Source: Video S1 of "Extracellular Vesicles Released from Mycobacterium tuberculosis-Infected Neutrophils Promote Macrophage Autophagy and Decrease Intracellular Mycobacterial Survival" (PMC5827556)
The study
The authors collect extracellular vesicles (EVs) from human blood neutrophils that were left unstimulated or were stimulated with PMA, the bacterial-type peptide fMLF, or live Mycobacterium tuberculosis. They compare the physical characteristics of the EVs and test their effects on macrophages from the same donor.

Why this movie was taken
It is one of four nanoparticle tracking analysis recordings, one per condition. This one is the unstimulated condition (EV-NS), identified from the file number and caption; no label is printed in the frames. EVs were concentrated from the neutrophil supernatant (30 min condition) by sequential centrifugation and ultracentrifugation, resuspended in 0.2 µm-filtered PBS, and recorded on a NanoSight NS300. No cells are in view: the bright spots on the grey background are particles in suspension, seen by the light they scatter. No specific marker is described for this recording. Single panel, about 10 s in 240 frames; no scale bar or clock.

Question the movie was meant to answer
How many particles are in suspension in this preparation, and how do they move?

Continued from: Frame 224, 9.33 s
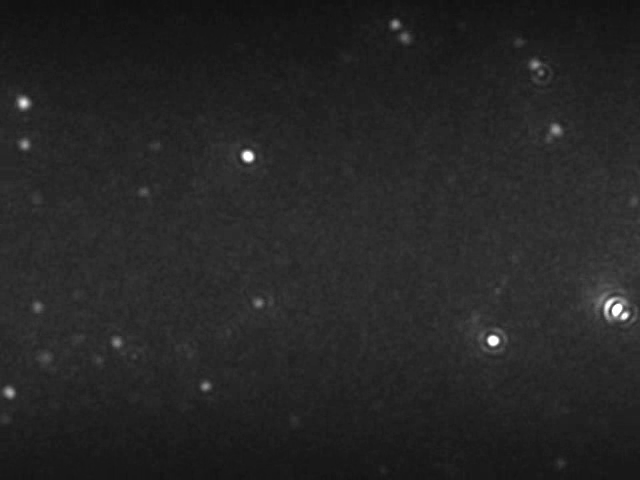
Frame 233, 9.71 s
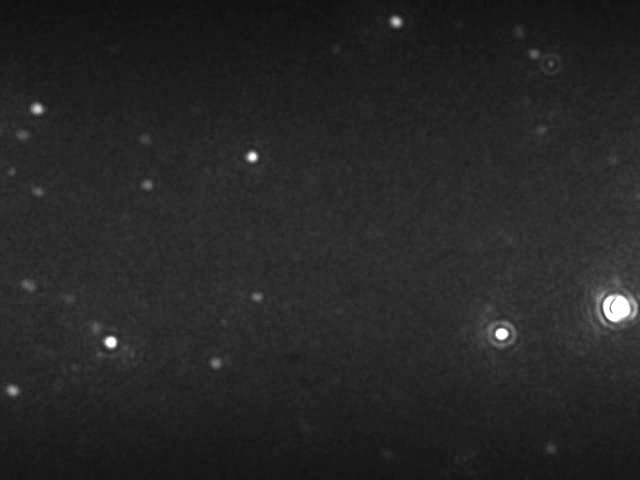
Brownian motion brings the two topmost vesicles into overlap for a second time. They overlap within about 0.15 s, and their elongated spot then swings from upright to sideways to diagonal before becoming one compact spot. Their return keeps weak association possible, although overlap could still explain it. Conversely, the ringed particle near the side edge nearly doubles its distance from its compact neighbour, supporting a passing encounter.

The flashing trio member fades and flares again, yet the light beside it stays extended along a similar diagonal for about a quarter of a second. That revives a loose doublet or elongated particle, which I had downplayed. The edge scatterer cycles from near-saturation to a two-lobed profile and back with little displacement, again fitting tumbling.

Most particles still rise with diverging sideways steps, but the upper-left scatterer sinks. Over ten seconds, the resting-neutrophil preparation has remained sparse and mostly dispersed, moving by diffusion on one slow drift that is much the same across the field. Scatter alone cannot establish how many particles are true vesicles.

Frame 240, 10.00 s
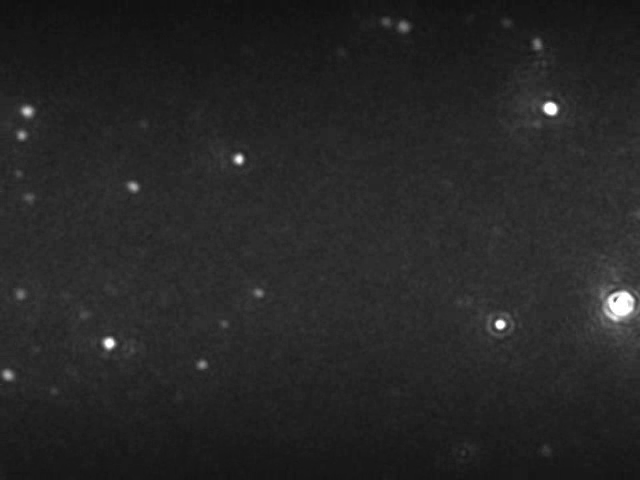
Brownian motion parts the two topmost vesicles again: they share one compact spot until about 9.8 s, then resolve side by side and step apart, brightening and dimming out of turn. This second separation after overlap argues against lasting adhesion, though weak, reversible association remains possible.

The flashing particle near the side edge, probably the trio member, behaves differently. It rises from near background, dims, then flares within one frame at the end, while a faint neighbour, whenever visible, lies on the same side at similar spacing. This strengthens the loose-doublet reading; a quarter of a second is still too brief to prove attachment.

The mid-field scatterer nearly fades and recovers within about 0.15 s, and the edge scatterer passes from two lobes through near-saturation to concentric rings, again fitting tumbling. The large ringed particle stays bright and rises. Many others shift sideways together with mixed vertical steps, and the suspension remains mostly dispersed.

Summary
Resting neutrophils can shed vesicles without a stimulus. Here their concentrated particulate fraction is suspended in PBS, away from the cells. Throughout, the particles wander independently, as Brownian motion predicts, on one slow drift that is nearly the same across the field. In ten seconds it carries them upward by nearly a third of the field's height and sideways by about a seventh of its width. Random steps explain most particles that briefly sink or move against it.

Encounters were mostly transient. A strong pair nearly merged by 1.26 s and parted by 2.05 s. Other touching pairs separated by 3.93 and 4.60 s, a cluster reopened by 6.03 s, and the two topmost particles overlapped and parted twice between about 8.2 and 10.00 s.

A few strong scatterers flickered out of step. The large ringed particle's brightness in one frame hardly predicted the next, while its ring size changed only slowly: it shrank slightly between 2.4 and 3.9 s, then widened by about a fifth by the end. That favours fast tumbling of an irregular body combined with slow movement in depth. The upper-left scatterer faded and recovered between about 7.5 and 9 s, which also fits depth motion. An even stronger scatterer appeared at the side edge by 4.60 s, was fully in view by 9.04 s, and kept changing profile. I saw no sustained aggregation.

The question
Partly. On how many, roughly two to three dozen particles are distinguishable at once, more if the faintest are included, with little change over ten seconds. That is within the 20 to 60 per field advised for this method [PMC3760643]. It is a visible count, not a concentration: illuminated volume and dilution are not given, and particles enter, leave, defocus and flicker. At the same cutoff, two companion recordings show similar or fewer spots and one about four times as many. Fringes around bright particles inflate that last count, and dilution and camera settings may differ, so this is not yet an effect of stimulation.

On how they move, the answer is clearer: irregular, independent paths plus shared drift. Faint particles tended to spread somewhat faster than bright ones, as smaller ones should, though the link is loose. The companion recordings drift in other directions and at other speeds, so the drift probably comes from handling or the chamber. Without a scale, diffusion coefficients and sizes cannot be calculated. Light scattering also cannot tell vesicles from protein aggregates [PMC11477862].

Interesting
A few strong scatterers stand apart from many faint particles. They could be larger plasma-membrane vesicles, aggregates or debris beside smaller vesicles or protein particles. I am confident that scattering differs, but not what the particles are. Cryo-electron microscopy, membrane-dye or CD66b fluorescence tracking, and detergent lysis would help, with a medium-only control.

Some strong scatterers flicker as tumbling bodies would, so they may be nonspherical or composite. I am fairly sure of tumbling for the ringed and edge particles, but not of their shape. The ringed particle's flicker is already lost from one frame to the next, so only faster, polarised-scatter recordings, matched to electron microscopy and spherical bead controls, could time its rotation.

The flashing particle near the side edge kept a faint neighbour at similar spacing for short spells, around 8.4 and 10.0 s. It may be a loose doublet, perhaps joined by adhesion proteins or DNA; my confidence is low because chance proximity fits too. Longer three-dimensional tracking, serial dilution and DNase or EDTA treatment could distinguish these.

